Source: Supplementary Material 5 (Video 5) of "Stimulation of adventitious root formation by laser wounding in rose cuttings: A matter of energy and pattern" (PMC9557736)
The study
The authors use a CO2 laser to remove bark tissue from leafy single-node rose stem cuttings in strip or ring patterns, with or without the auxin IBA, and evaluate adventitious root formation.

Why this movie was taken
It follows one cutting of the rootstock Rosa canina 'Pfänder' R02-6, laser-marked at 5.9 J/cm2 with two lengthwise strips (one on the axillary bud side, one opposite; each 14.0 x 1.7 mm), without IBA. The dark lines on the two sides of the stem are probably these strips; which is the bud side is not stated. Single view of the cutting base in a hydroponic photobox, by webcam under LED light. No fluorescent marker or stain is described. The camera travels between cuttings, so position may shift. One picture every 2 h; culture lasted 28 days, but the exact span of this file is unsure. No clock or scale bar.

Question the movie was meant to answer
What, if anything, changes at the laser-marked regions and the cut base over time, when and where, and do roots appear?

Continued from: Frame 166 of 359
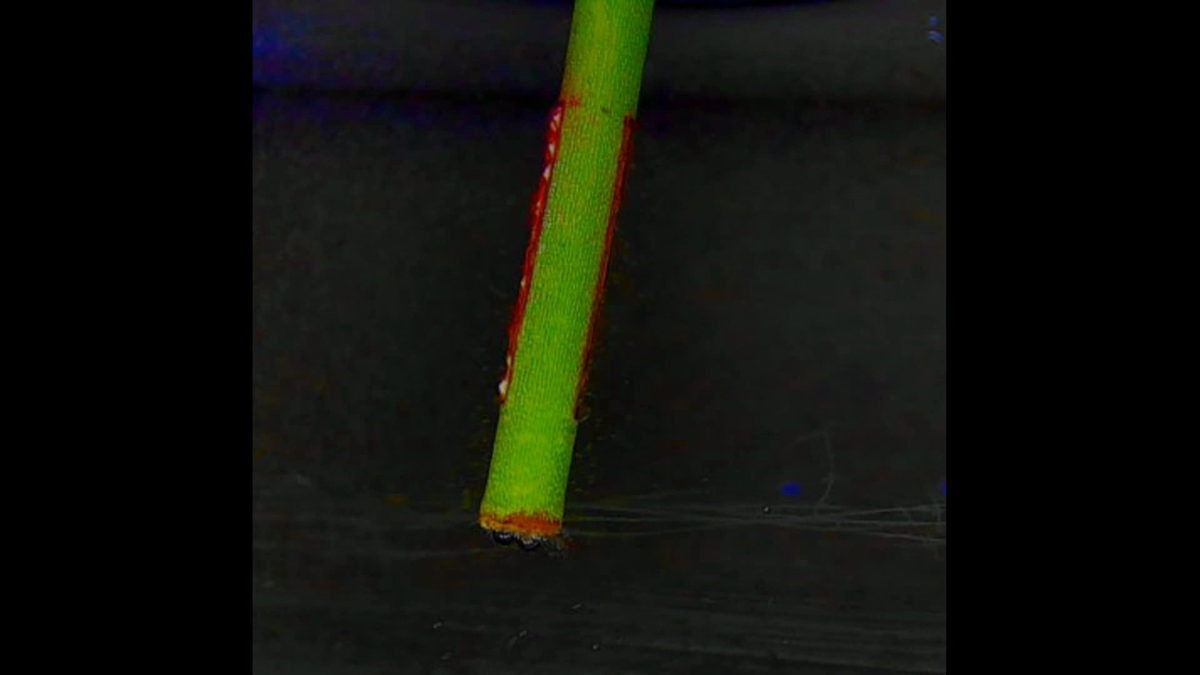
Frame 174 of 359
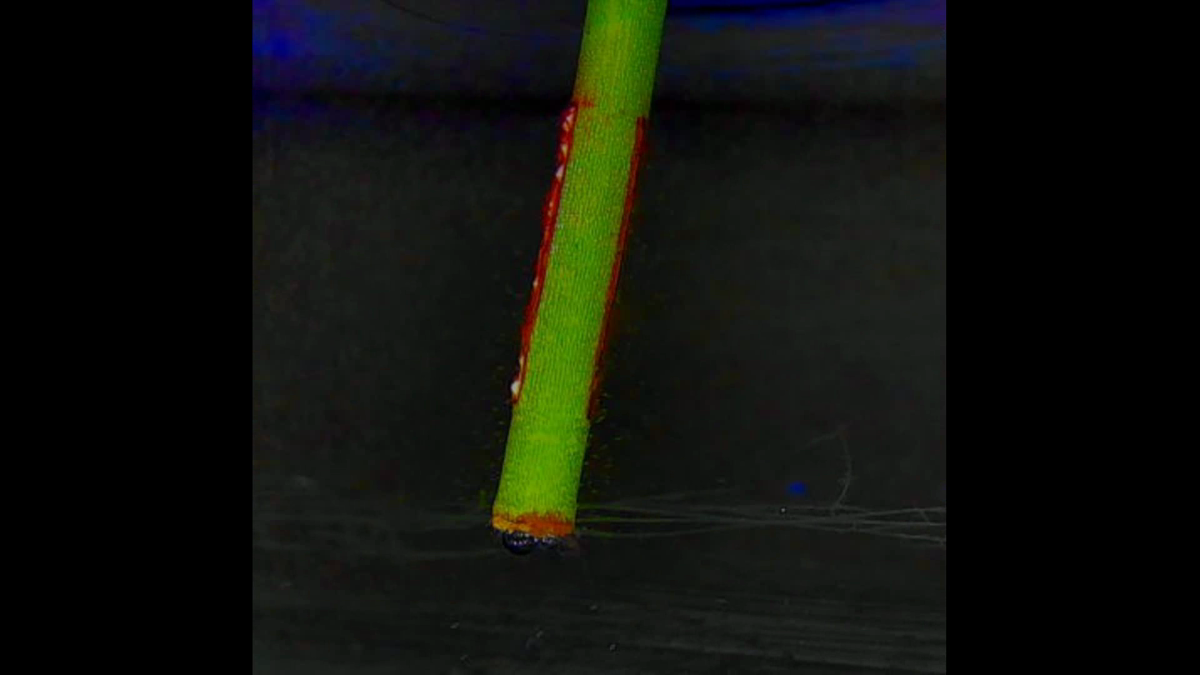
The cutting shows no clear new regeneration over these eight hours (nominally 7.7 to 8 days). The probable callus at the lower end of the more reactive strip stays pale, rounded and slightly protruding, but does not lengthen into a tip, so nothing yet favours a root over callus. Its dividing cells could still be adding tissue too slowly to resolve here. The mid-strip and leafward spots hold their places, the opposite strip bears no pale outgrowth, and the bark bridge keeps its chlorophyll.

The clearest change is beneath the cut, where small beads give way to one larger, smooth one, which then persists. Such quick merging strongly favours gas bubbles over callus, which cannot fuse like this. The gas may come from the solution, from air in the xylem or pith, or from oxygen made by the green bark; this view cannot tell. Above the bubble, the cream tissue along part of the cut rim stays in place, so it is separate from the gas and still fits callus. No root emerges, and the fine threads do not clearly lengthen or thicken.

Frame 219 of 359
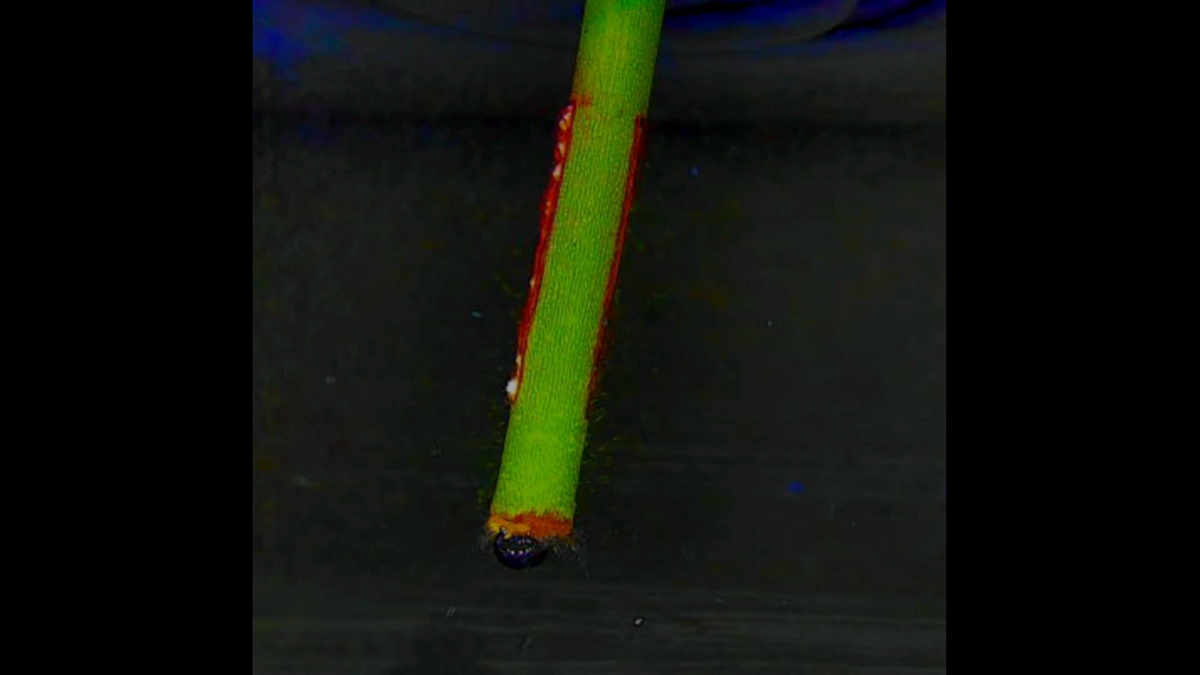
The cutting keeps building probable callus over these 50 hours (nominally 8 to 10 days). At the lower end of the more reactive strip, the pale knob gains more than half again in visible area and protrudes further. Slow, rounded growth without a tip fits inner-bark or cambial-zone cells dividing in several directions, whereas a root would be expected to elongate along one axis. The leafward spots look slightly fuller. The opposite strip broadens at most slightly in its leafward half and bears no pale tissue. The bark bridge keeps its chlorophyll.

At the cut base, the cream tissue also thickens into a ledge along part of the rim, and the base flares slightly; this is probably callus, mixed with browned dead tissue. The gas bubbles merge and enlarge into one about 1.4 mm across, hiding part of the wound. A fine fuzz gathers around the rim; it is far thinner than typical rose roots and is probably microbial filaments feeding on leaked sugars, or trapped debris. The long sideways threads vanish early and together, so loose fibres or surface lines fit them better than microbial growth. No root emerges.

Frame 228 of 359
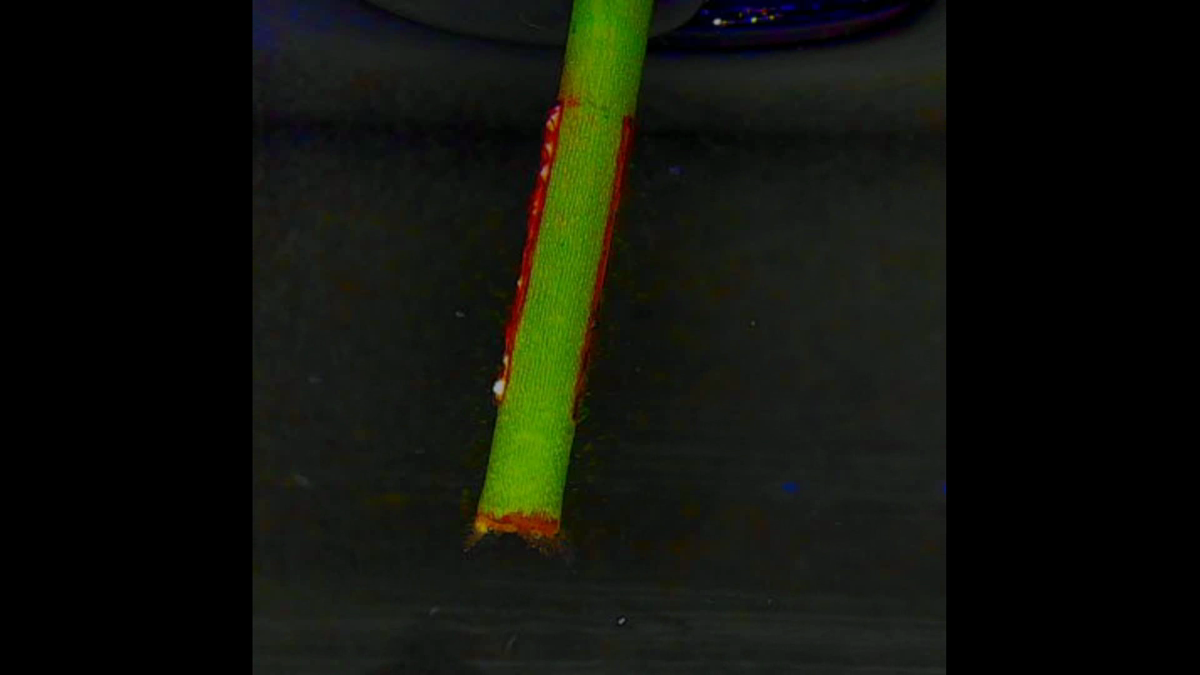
The cutting shows no clear new regeneration over these 10 hours (nominally 10.1 to 10.5 days). The probable callus at the lower end of the more reactive strip keeps its rounded, tipless shape. Its cells may still be dividing, but too slowly to resolve over this interval. The leafward and mid-strip spots hold their places, the opposite strip bears no pale outgrowth, and the bark bridge keeps its chlorophyll.

The gas bubble changes little for about six hours, then is gone in the next picture, within two hours. It probably detached or burst, since slow dissolving should have shrunk it first.

Its loss uncovers the cut edge: a cream bulge at one corner continues into a paler ledge, while the other half is browned. The pale part is probably a small basal callus and the brown part dead surface tissue with oxidised phenolics. The fine fuzz stays attached on both sides of the gap where the bubble sat, so it does not depend on the bubble for support. A microbial film or trapped debris still fits it better than roots.

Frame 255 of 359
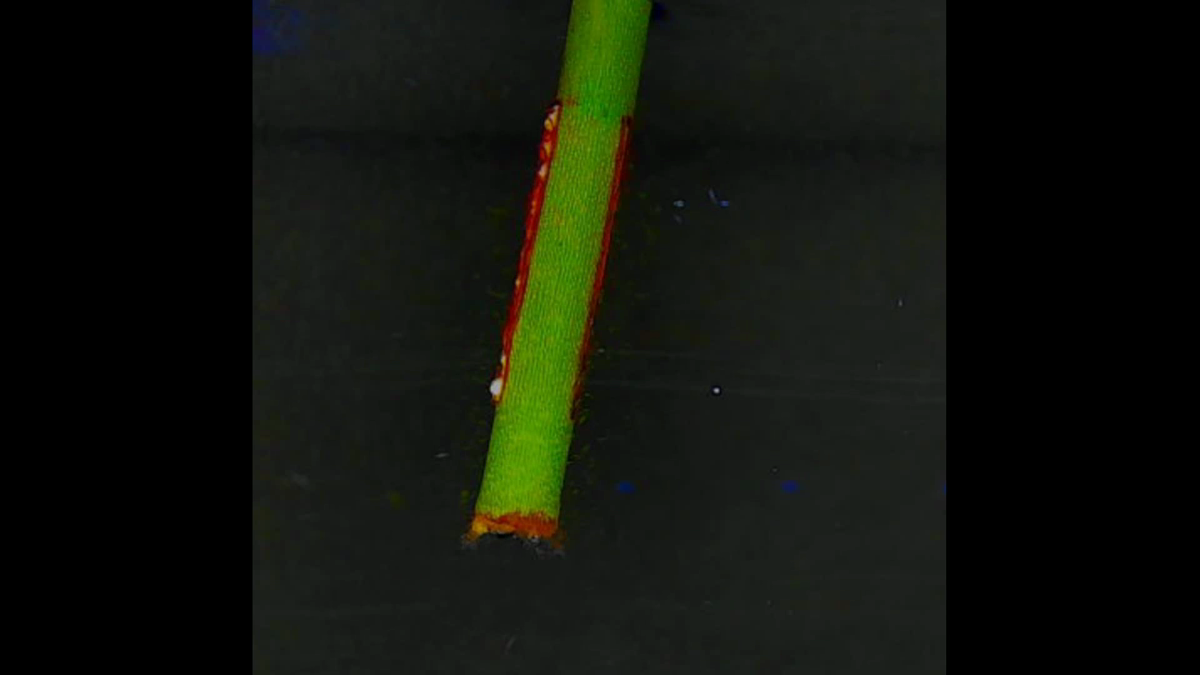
The cutting goes on adding a little tissue over these 30 hours (nominally 10.5 to 11.75 days). The probable callus at the lower end of the more reactive strip grows by roughly a fifth in visible area and stays round, with no elongating tip. Slow division in several directions would keep this shape, whereas an emerged root would normally have begun to lengthen along one axis. The leafward spots hold their places; their yellower cast in the last pictures coincides with a lighting and backdrop change that also darkens the upper stem, so it is not yet evidence of greening or ageing callus. The opposite strip bears no pale outgrowth, and the bark bridge keeps its chlorophyll.

At the cut base, a small dark-edged bubble forms within about six hours, grows, then looks smaller by the end. Its return suggests that gas is still being released or trapped there, though the source is unclear. The cream bulge and ledge persist along part of the rim, probably as basal callus, beside browned tissue and fuzz. No thick, directed root forms.

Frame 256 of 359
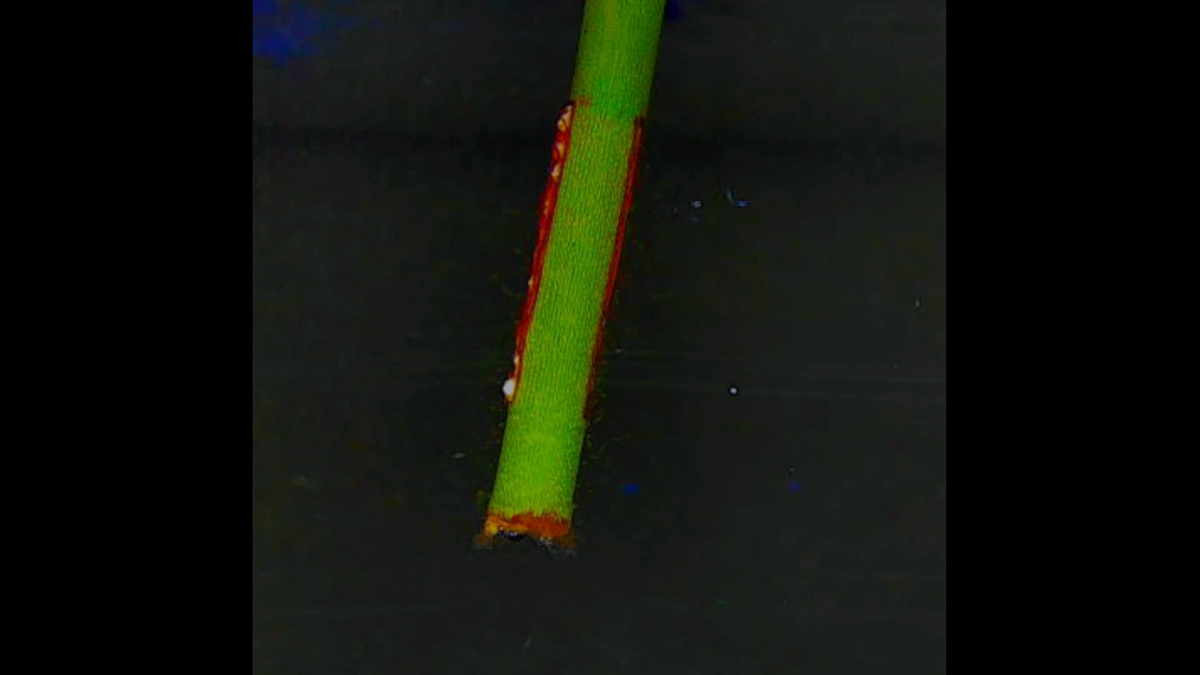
The cutting shows no visible regeneration over these two hours (nominally day 11.8), as expected, since callus cells commonly need most of a day or more to divide. The whole stem appears shifted, but marks in the surroundings move with it, so this is camera travel rather than bending or growth.

The probable callus at the lower end of the more reactive strip keeps its rounded, tipless shape, and the leafward and mid-strip spots hold their places along the wound. Keeping the same outline from a slightly different viewpoint supports solid tissue fixed to the wound over a passing highlight, but says nothing new about its growth. The opposite strip bears no pale outgrowth, and the bark bridge keeps its chlorophyll.

At the cut base, the dark-edged bubble looks a little more distinct, a difference too small to show fresh gas release. The rim keeps its cream corner bulge beside browned, fuzzy tissue, without a root.

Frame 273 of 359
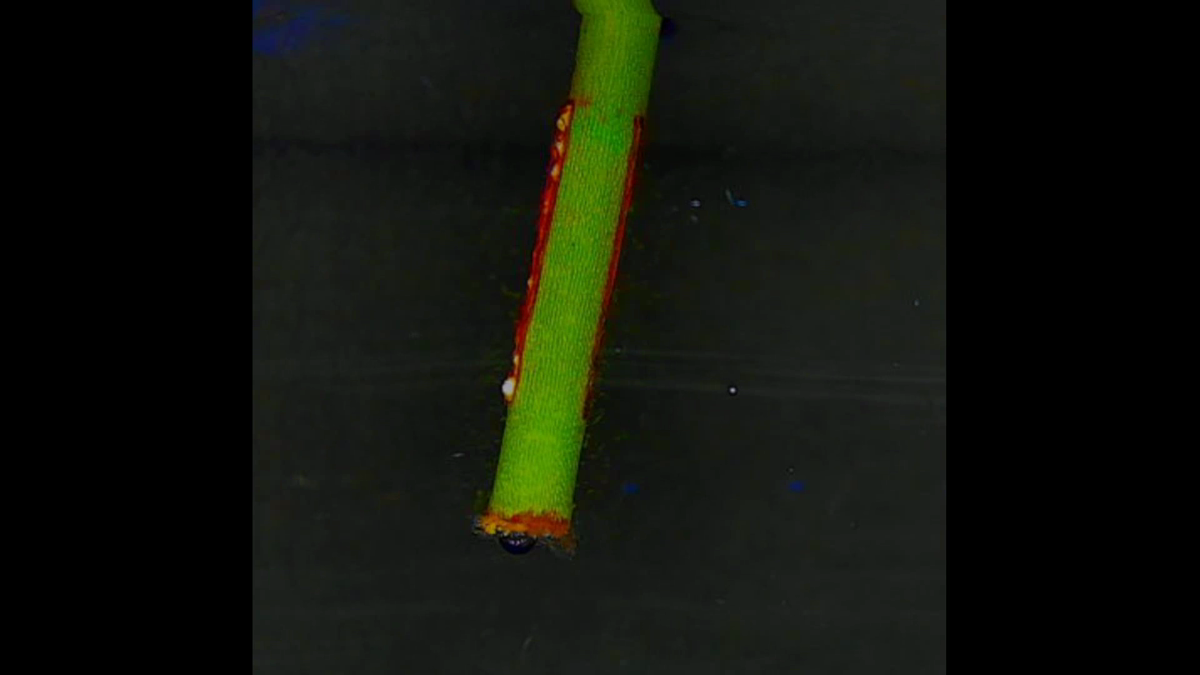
The cutting's wound tissue grows only slightly over these 18 hours (nominally 11.8 to 12.6 days), while gas collects beneath its cut base. The bubble swells gradually until it bulges below the rim. This continuous growth suggests slow gas release from the exposed xylem or pith, or from solution onto the rough wound surface, but it does not show which, and it is not callus.

The probable callus at the lower end of the more reactive strip stays pale, round and tipless, and is at most about 5% larger. The leafward lumps keep their size but turn yellower, while the knob stays white and the bark unchanged. Because only they change, this is more likely a real shift, such as phenolic build-up in ageing callus, than lighting alone, though the falling water may alter the light at that end. The opposite strip bears no pale outgrowth, and the bark bridge keeps its chlorophyll. Near the top, a wider outline comes into view while the strips stay in place, so this is probably refraction at a falling waterline and not stem thickening.

The rim spreads a little wider, with probable callus at one corner beside browned, fuzzy tissue, and no root.

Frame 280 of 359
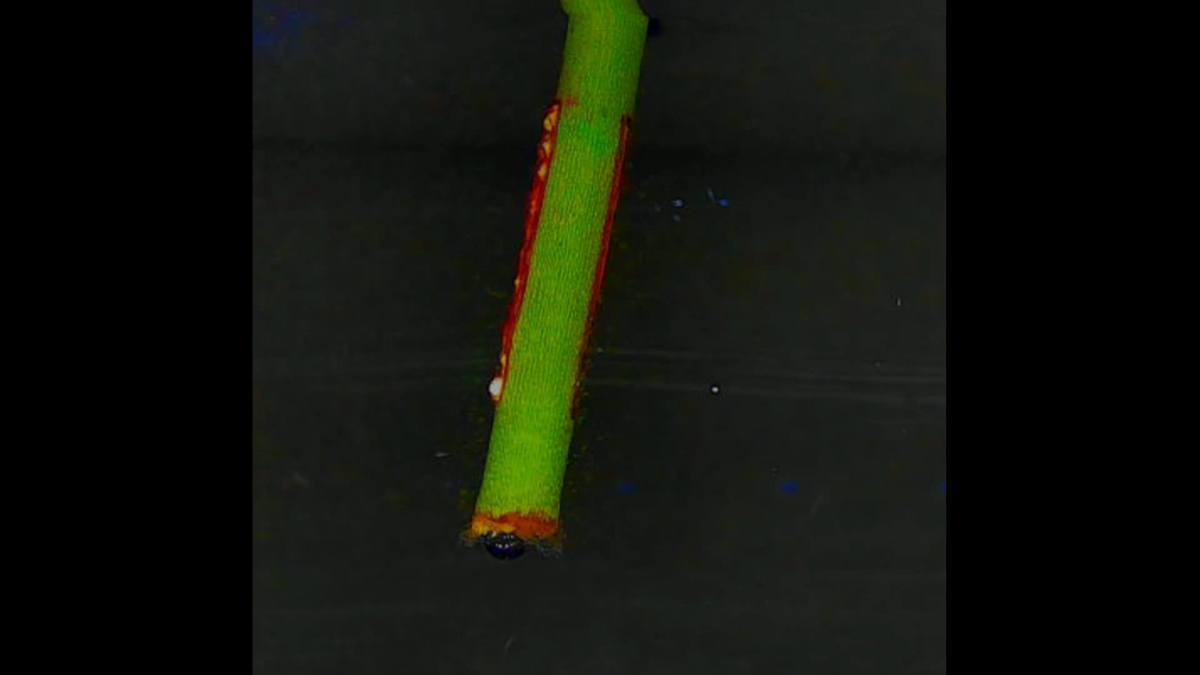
The cutting shows little new outgrowth over these eight hours (nominally 12.6 to 12.9 days). The probable callus at the lower end of the more reactive strip keeps its pale, round, tipless outline. Its cells are dividing too slowly to resolve over this interval, and the continued lack of a tip gives no support for an emerging root. The leafward lumps hold their places and grow yellower still, while the knob stays white and the bark keeps its tone. Ageing callus with phenolic build-up could do this; a local change in light as the water falls is the main alternative. The opposite strip bears no pale outgrowth, and the bark bridge remains firm and chlorophyll-rich, so the tissue between the wounds still seems alive.

At the cut base, the bubble bulges a little further below the rim, consistent with slow gas collection continuing. The rim keeps its cream bulge, probably callus, among browned and fuzzy tissue, without a root.

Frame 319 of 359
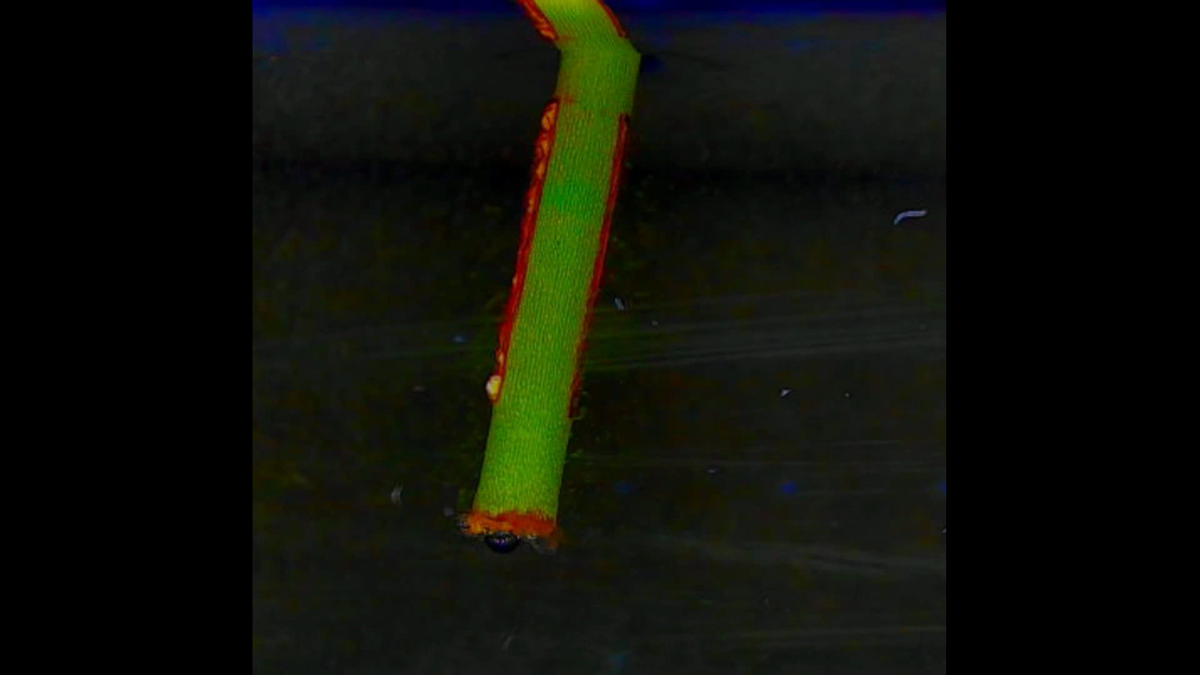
The cutting still produces no root over these 44 hours (nominally 12.9 to 14.75 days), and its wound tissues now differ along the strip. The leafward lumps turn dull orange during the first half-day, before the bark's brightness changes, which suits phenolic build-up or suberised walls in ageing callus. The knob at the lower end enlarges slightly and stays white at first, then turns cream only as the whole stem dims, so its colour change is more likely lighting. In the dimmer light its surface looks finely lobed, as callus often is, and it has no tip. The opposite strip bears no pale outgrowth.

At the cut base, the bubble enlarges to about 1.6 mm, is lost within one two-hour step, then re-forms at the same place within about a day, so gas is still collecting there. While uncovered, the rim shows a ragged edge flared wider than the stem, with probable callus at one side among browned, fuzzy tissue.

The deeper-green band moves down the bark with the apparent waterline, so it is probably optical and not new chlorophyll. The dark edges above the bend are likewise probably a second image of the strips at the water surface, not fresh damage.

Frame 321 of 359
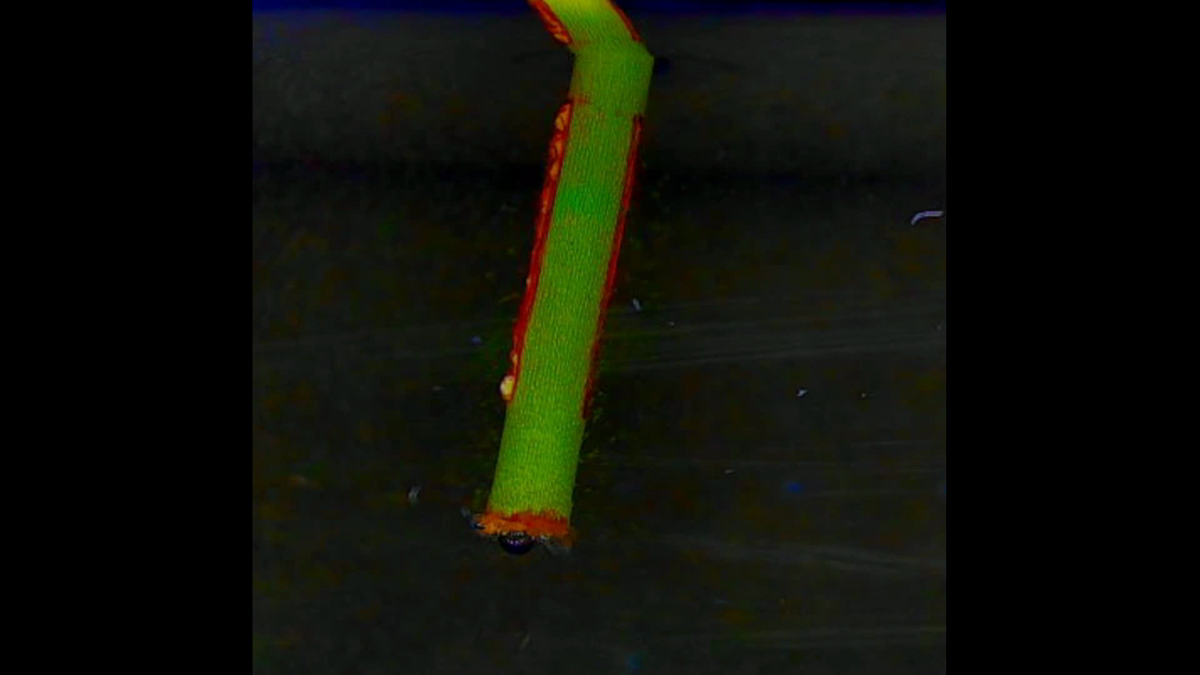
The cutting shows no visible regeneration over these two hours (nominally day 14.8), far too short for callus to show growth. The stem and surrounding marks shift together, so this is camera travel and not bending or growth.

The probable callus at the lower end of the more reactive strip stays cream, round and tipless. Its shape and colour persist from a slightly different angle, which argues against a passing glint, but the whole stem is still dimmer than before, so lighting remains the simpler reason for its cream tint. The leafward spots stay dull orange and in place. The opposite strip's lower end looks narrower, probably because it is now seen more edge-on, so this is not evidence of wound closure or tissue loss.

The bark bridge keeps its chlorophyll. At the cut base, the gas bubble stays attached at nearly the same size, and the ragged, flared rim bears no root.

